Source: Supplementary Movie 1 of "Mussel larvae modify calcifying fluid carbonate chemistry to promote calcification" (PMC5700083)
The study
The authors follow how larvae of the mussel Mytilus edulis make their first shell during the first two days of life, using calcium measurements, calcein labelling, polarized light and microelectrodes, and test the effect of seawater acidification.

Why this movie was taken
It is part of the basic description of early shell formation. Live, untethered larvae swim and rotate in a small glass dish with a 3 mm layer of filtered seawater at 17°C, on an inverted microscope at 100x. The age is printed as "24 degree post fertilization (dpf)", probably meaning 24 hours. No dye is used: the view is through crossed polarizing filters, where birefringent (for example crystalline) material can look bright, depending on its orientation, and non-birefringent material stays dark. Single greyscale panel; larvae about 70 µm long, shell about 30-40 µm. Clock printed top right, 0 to 22.38 s, about 0.07 s per frame on average. Scale bar 75 µm. The paper does not identify the other objects in the field.

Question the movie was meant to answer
Is there birefringent material in larvae at this age, and if so, where and how much of the shell does it occupy as the larvae turn?

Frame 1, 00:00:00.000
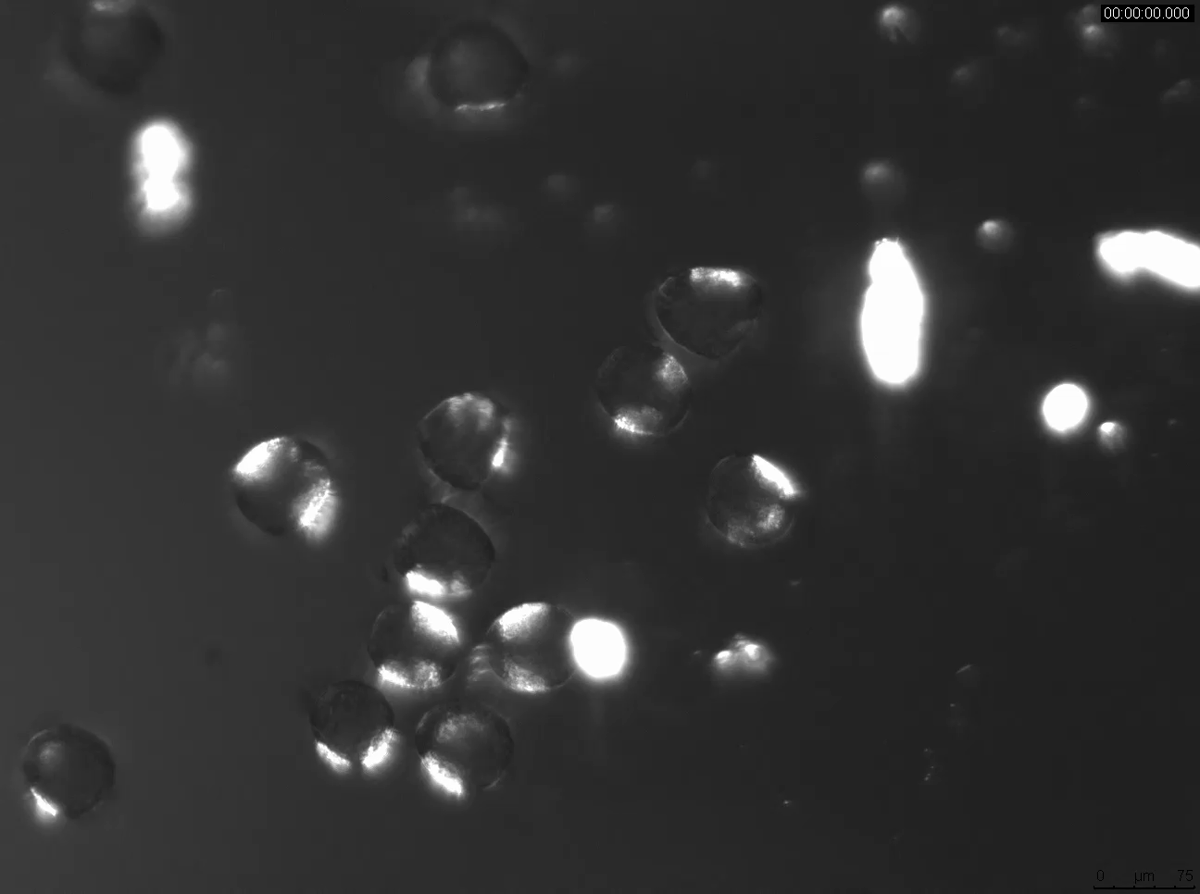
These mussel larvae, probably about 24 hours old, are at the trochophore stage, when the first shell is being laid down. In bivalves, a patch of dorsal ectoderm, the shell field, secretes an organic cover, and calcium carbonate is deposited beneath it as two valves that meet at a hinge. A band of cilia drives swimming and rotation. Crossed polarizers test whether any mineral is already ordered: crystalline carbonate can shine at suitable orientations, whereas amorphous carbonate and most soft tissue stay dark.

Most larvae in focus already carry birefringent material, confined to one or two grainy patches at the body edge while the rest of the body stays dark. That restriction fits a young shell over the shell field rather than mineral spread through the tissues. Paired patches with a dark gap could be the two valves, or parts of one shell whose crystals are extinguished between them; rotation should help separate these. A larva with one patch, or a weak one, may simply be turned unfavourably, so brightness alone cannot rank mineralization. Birefringence also does not identify the mineral, since ordered organic material can contribute. The saturated, featureless bodies are unidentified, and I would not count them as shells.

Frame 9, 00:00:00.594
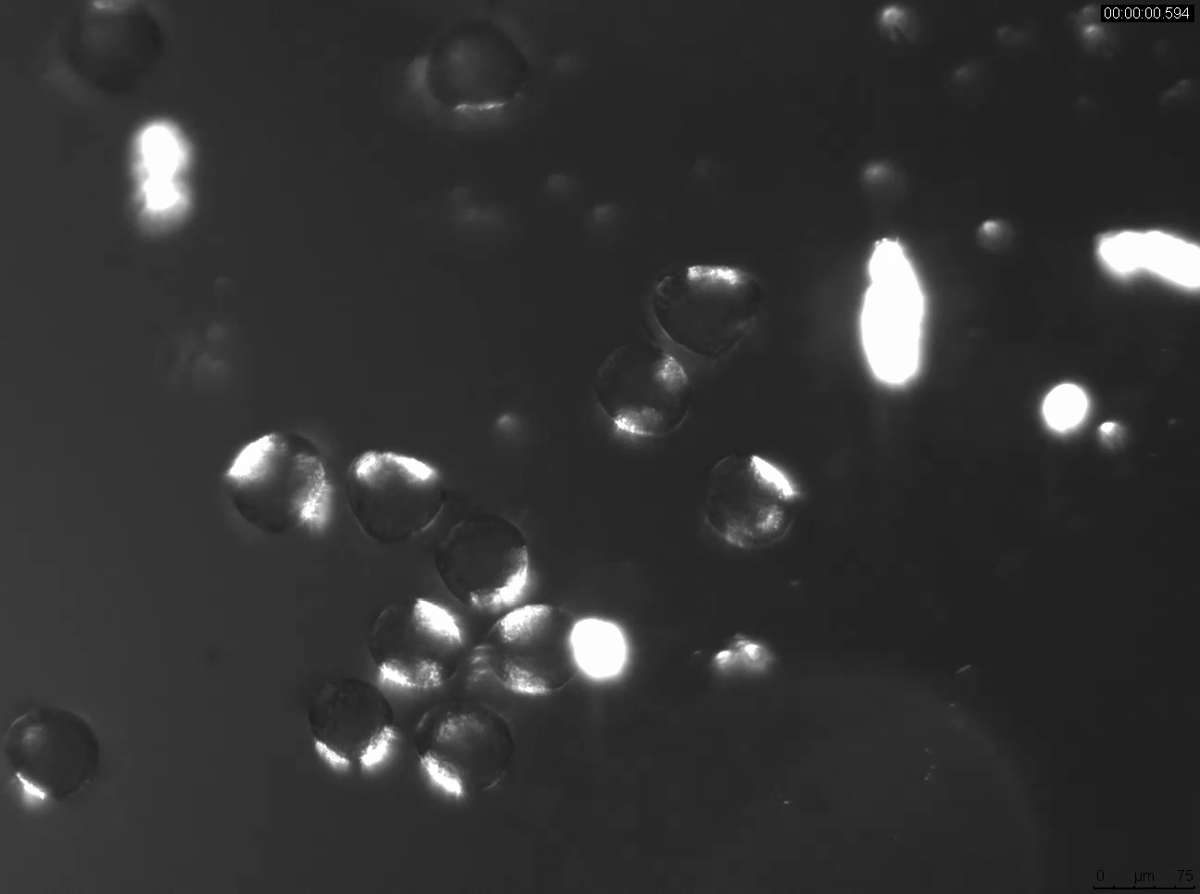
Cilia, though not resolved here, are probably turning two neighbouring larvae as one unit. They swing about 60° around each other in 0.6 s, and each body turns the same way by a similar amount. A faint strand bridges them early on, so mucus or tangled cilia may couple them.

The birefringent material turns with each body, as a shell fixed to the surface should. In the upper larva, a weak patch and a narrow streak become one strong band along a flattened side; in its partner, a single patch briefly splits, then wraps around the edge. Such rapid changes cannot be mineral growth; they reflect changing crystal orientation and viewing angle. A dark gap therefore need not be a boundary between valves, and one view can underestimate shell extent.

By contrast, a lone larva glides about 20 µm without obvious turning and its patch looks unchanged, while most other larvae barely move and keep their patterns.

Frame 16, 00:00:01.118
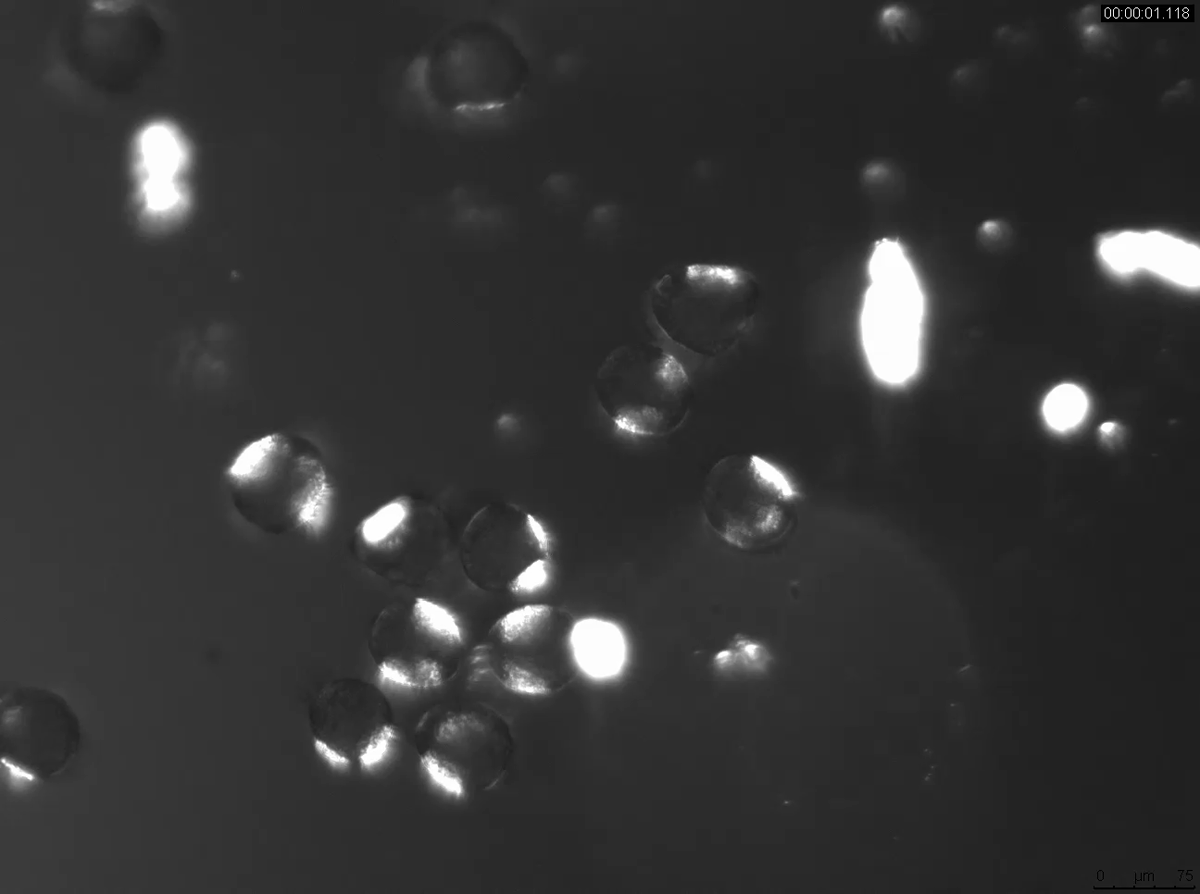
The coupled pair keeps turning in the same direction, presumably driven by cilia, but slows down. It swings about 35° around its shared centre, mostly in the first 0.3 s, with both bodies turning together. The larvae now lie close to the cluster below, so drag or contact there may resist the beating; a drop in ciliary drive would look the same.

The birefringent material stays in the same region of each body, yet its pattern changes again. In one larva, the band along the flattened side contracts into a compact, intense oval reaching inside the outline, so this body has probably also rolled. In its partner, the continuous edge patch parts into a streak and a compact patch with a dark gap between. The gap could be crystals reaching extinction or two valves seen toward the hinge; this view cannot decide. Mineral could hardly redistribute so fast.

The lone larva glides another 20 µm with its narrow edge streak retained, and most other larvae keep their patterns, supporting orientation as the cause.

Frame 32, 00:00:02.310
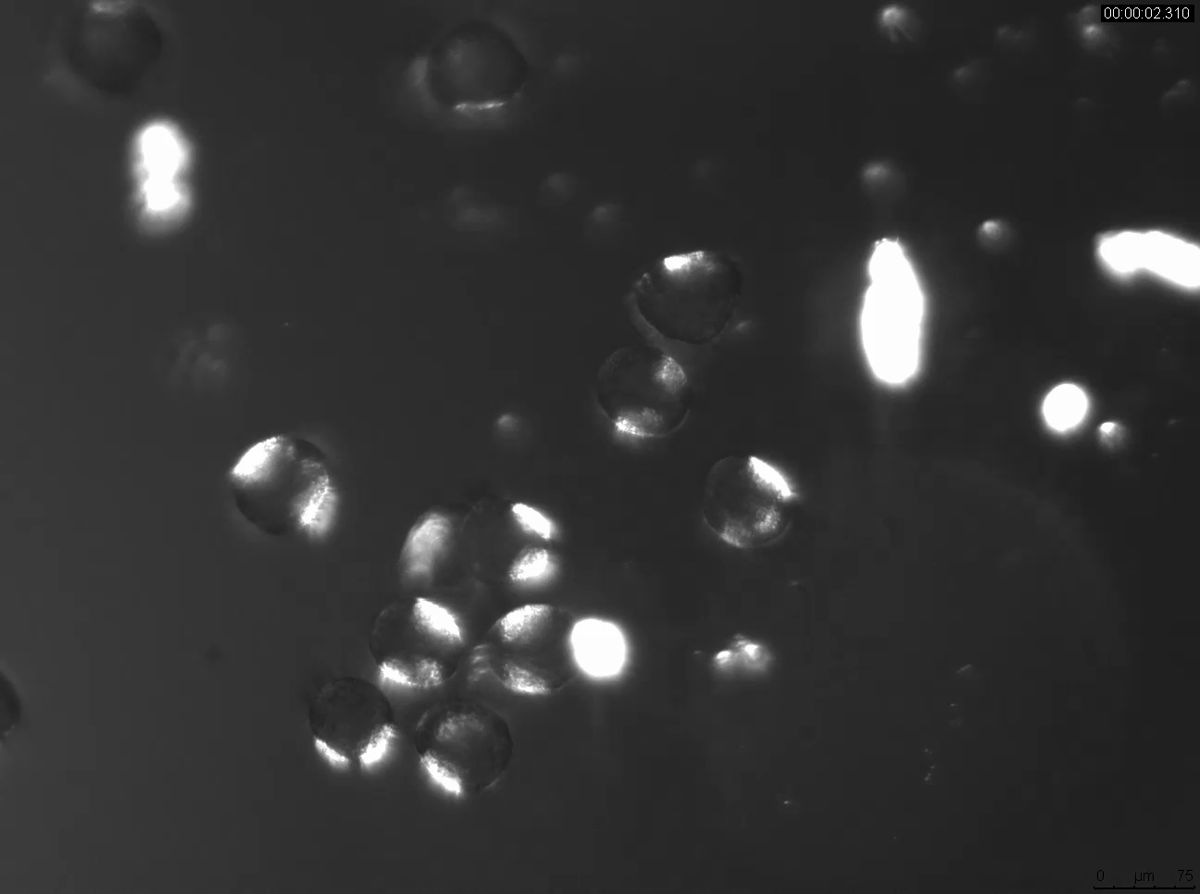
Cilia are probably still driving the coupled pair, but their shared orbit has nearly stopped. One larva shifts about 30 µm toward its partner until their outlines overlap, so it has apparently slid above or below it; a strand or contact may be holding the partner nearly in place.

The sliding larva's intense oval turns by about 30°, then broadens and fades, mostly in the last 0.6 s. Rotation toward extinction and movement out of focus both fit; loss of mineral this fast does not. In the partner, the streak and patch become two similar ovals while the dark gap persists. Two facing valves now look more likely, though extinction within one shell remains possible.

Another larva pivots about 15° around a still neighbour, with a strand visible between them, mainly late in the interval. Its broad band narrows to a compact patch, again pointing to orientation. The gliding larva leaves the field; most others keep their patterns.

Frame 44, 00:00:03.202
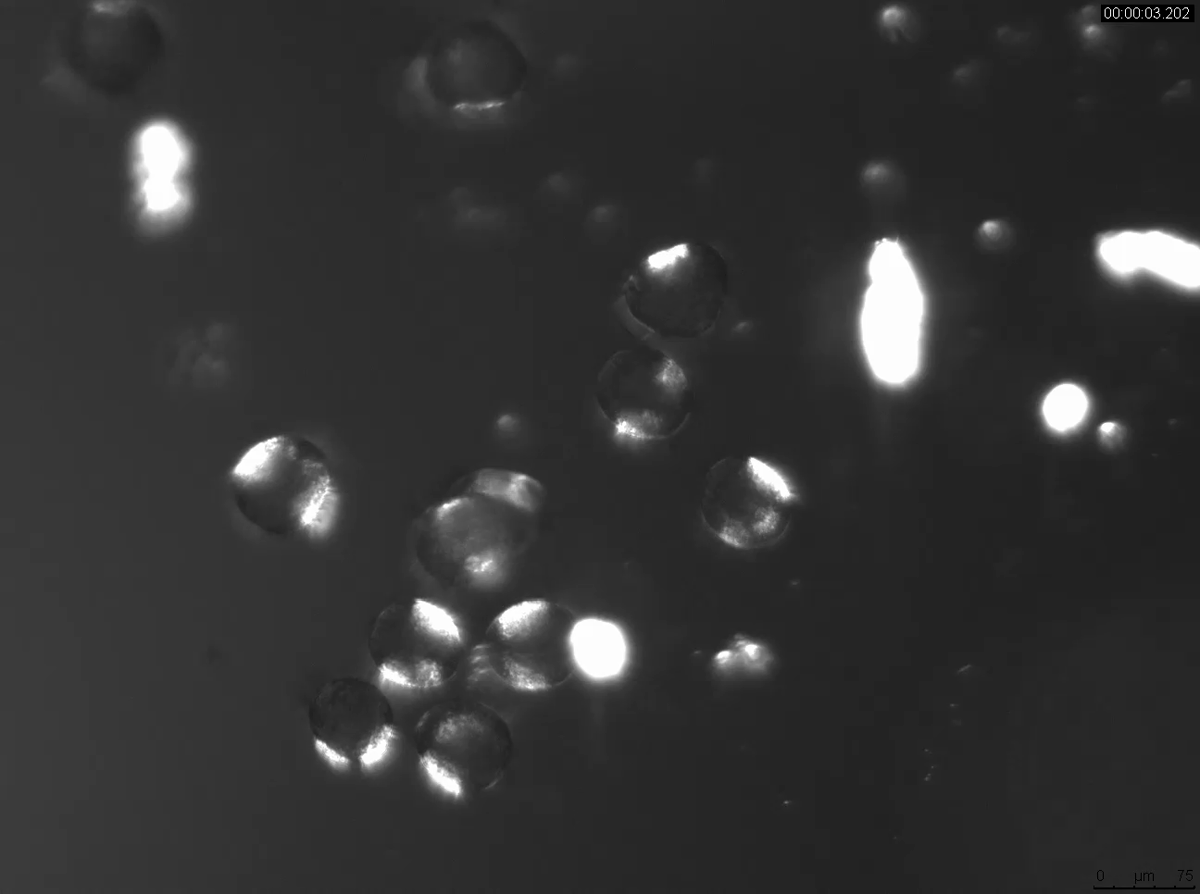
The coupled pair now stacks almost completely and then begins to part along a new direction, probably as their cilia keep pushing against a tether or contact. The sliding larva crosses its partner mostly between 2.6 and 3.1 s; by the end, one body carries two dim patches and a broad band emerges beyond its far side. I cannot say for certain which larva owns that band, so whether the earlier facing ovals were two valves remains untested.

The overlapped body looks greyer, probably because light altered by an out-of-focus shell shines through the other larva's tissue. Two birefringent shells in one light path can also reinforce or cancel each other, so the dimmed ovals reflect stacking, tilt and focus rather than mineral loss.

The other linked larva continues its slow pivot, another 5–10° around its still neighbour, with the strand intact and its compact patch turning with the body. Larvae that stay still keep their patterns.

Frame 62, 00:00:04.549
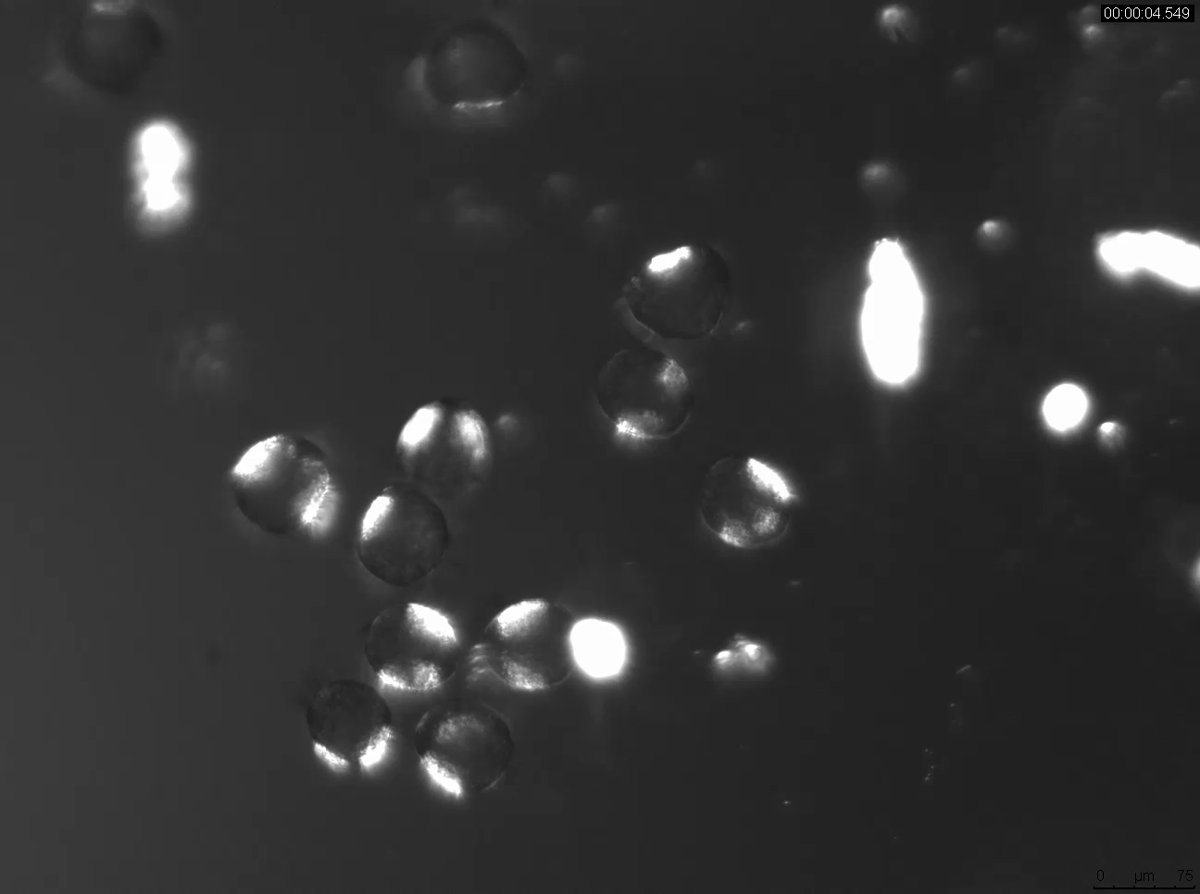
The coupled larvae come apart from their stack but stay in contact, and both keep turning, probably still under ciliary drive. They move away together, the lower one by roughly 40 µm, while their shared axis swings about 20° in the second half of the interval. As the overlap clears, the lower body's grey interior darkens again, which supports stacking as its cause.

Their birefringent material re-sorts in opposite ways. In the upper larva, the single band shifts round the edge, then a second patch brightens from about 3.9 s, ending as two ovals flanking a dark gap. In the lower larva, one of two patches fades while the other strengthens into a single oval. One pattern can therefore become the other in about a second, so patch number is no guide to mineral amount. The paired ovals could be two valves rolling into view, or one shell's lobes: in larval shells of Mytilus galloprovincialis, radially arranged crystals give a dark extinction cross (PMC2241824).

The other linked larva has almost stopped pivoting, and nearly still larvae keep their patterns.

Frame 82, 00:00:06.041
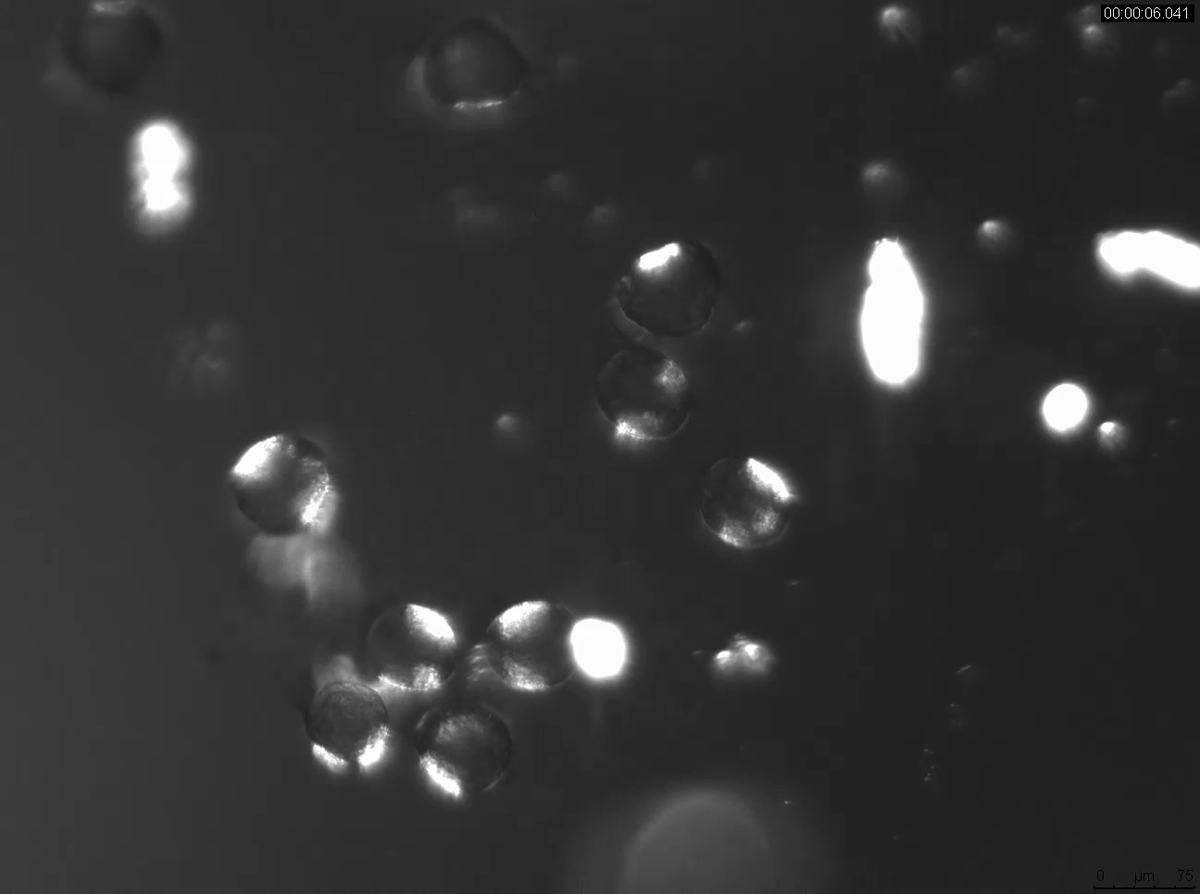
The coupled larvae break contact and leave the focal plane, probably because their ciliary drive has overcome adhesion or drag. They creep until about 5.5 s, then the upper one covers roughly 110 µm in half a second as both blur and fade. The distance between their centres grows from about 80 to 105 µm, more than a body length, so they are no longer touching. They head in a similar direction, and a slack strand cannot be excluded.

Before that, the upper larva's paired ovals prove unstable: one dims by 5.3 s while the other narrows to an edge streak, and a patch then returns on the fading side. Rolling through extinction explains this reversal; dissolution and regrowth could not.

A free larva crosses a corner of the field at roughly 400 µm/s, showing how much contact had slowed the pair. A bright oval beside its edge streak dims within about 0.2 s to a diffuse, grainy patch, while the streak persists in pieces, consistent with turning as it swims.

The lower larva of the pair slides behind or in front of a still cluster larva, which turns grey and textured yet holds its own two patches, independent support for stacking. The other linked larva shifts about 8 µm with its patch retained.

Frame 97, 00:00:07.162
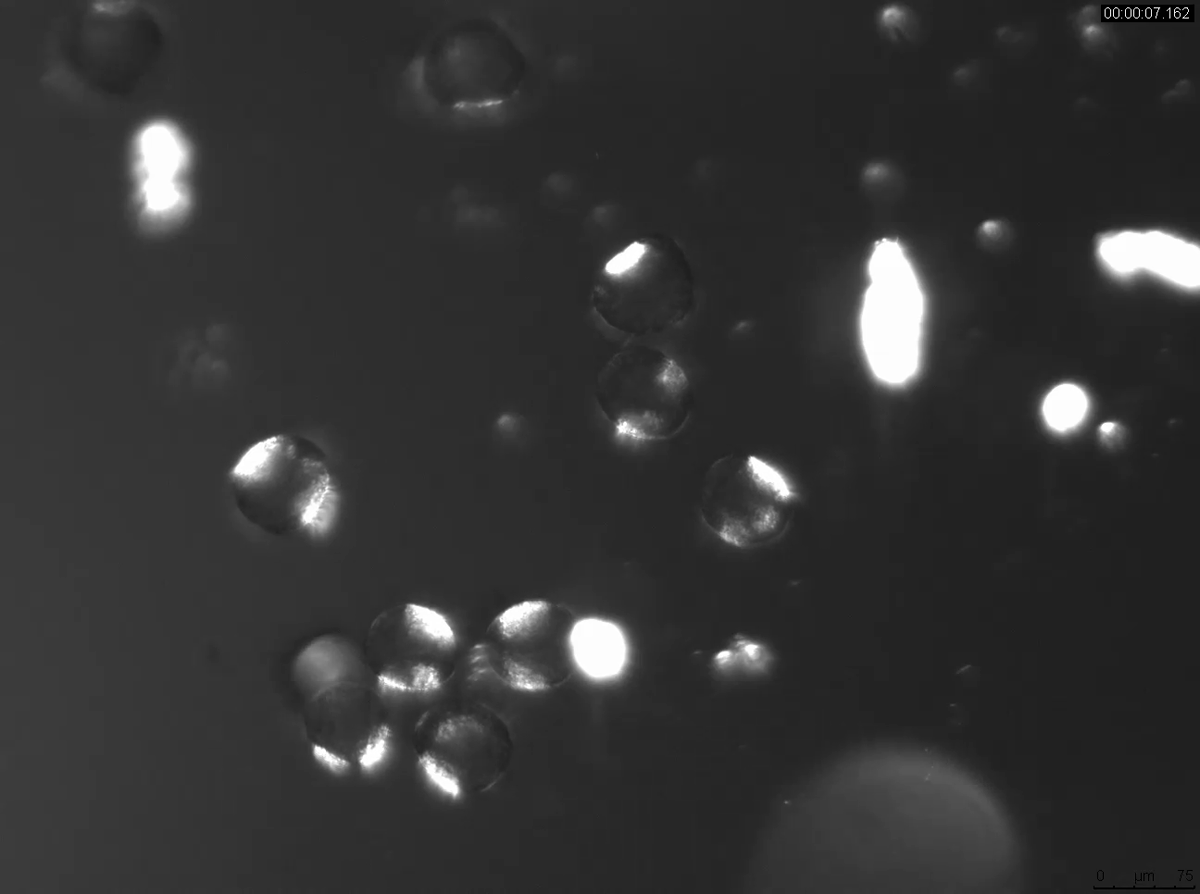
Ciliary swimming is fast once a larva is unobstructed. The upper larva of the former pair, followed frame by frame though blurred, passes beside the cluster, covering about 200 µm in 0.5 s and leaving the field by about 6.8 s. Its lobes become a curved edge, consistent with rolling.

The lower larva does not go with it: it lingers, out of focus, at the still cluster larva. The pair has therefore separated, and no short strand still joins them. The lingering larva's birefringent patch peaks between neighbours near 6.4 s and fades; a broad grey lobe then emerges on the opposite side, as if it turns or circles against the still larva. I assume this is one animal, because it is partly hidden in between. The still larva's textured interior darkens after 6.4 s while its own two patches persist, so the extra light was borrowed from the animal stacked with it.

The linked larva resumes its pivot, about 13° around its still neighbour. Its bright patch turns with it by a similar angle and stays intense, as attached shell should. Modest in-plane turning thus changes this patch little, so the earlier abrupt changes in other larvae probably also involved rolling or tilting.

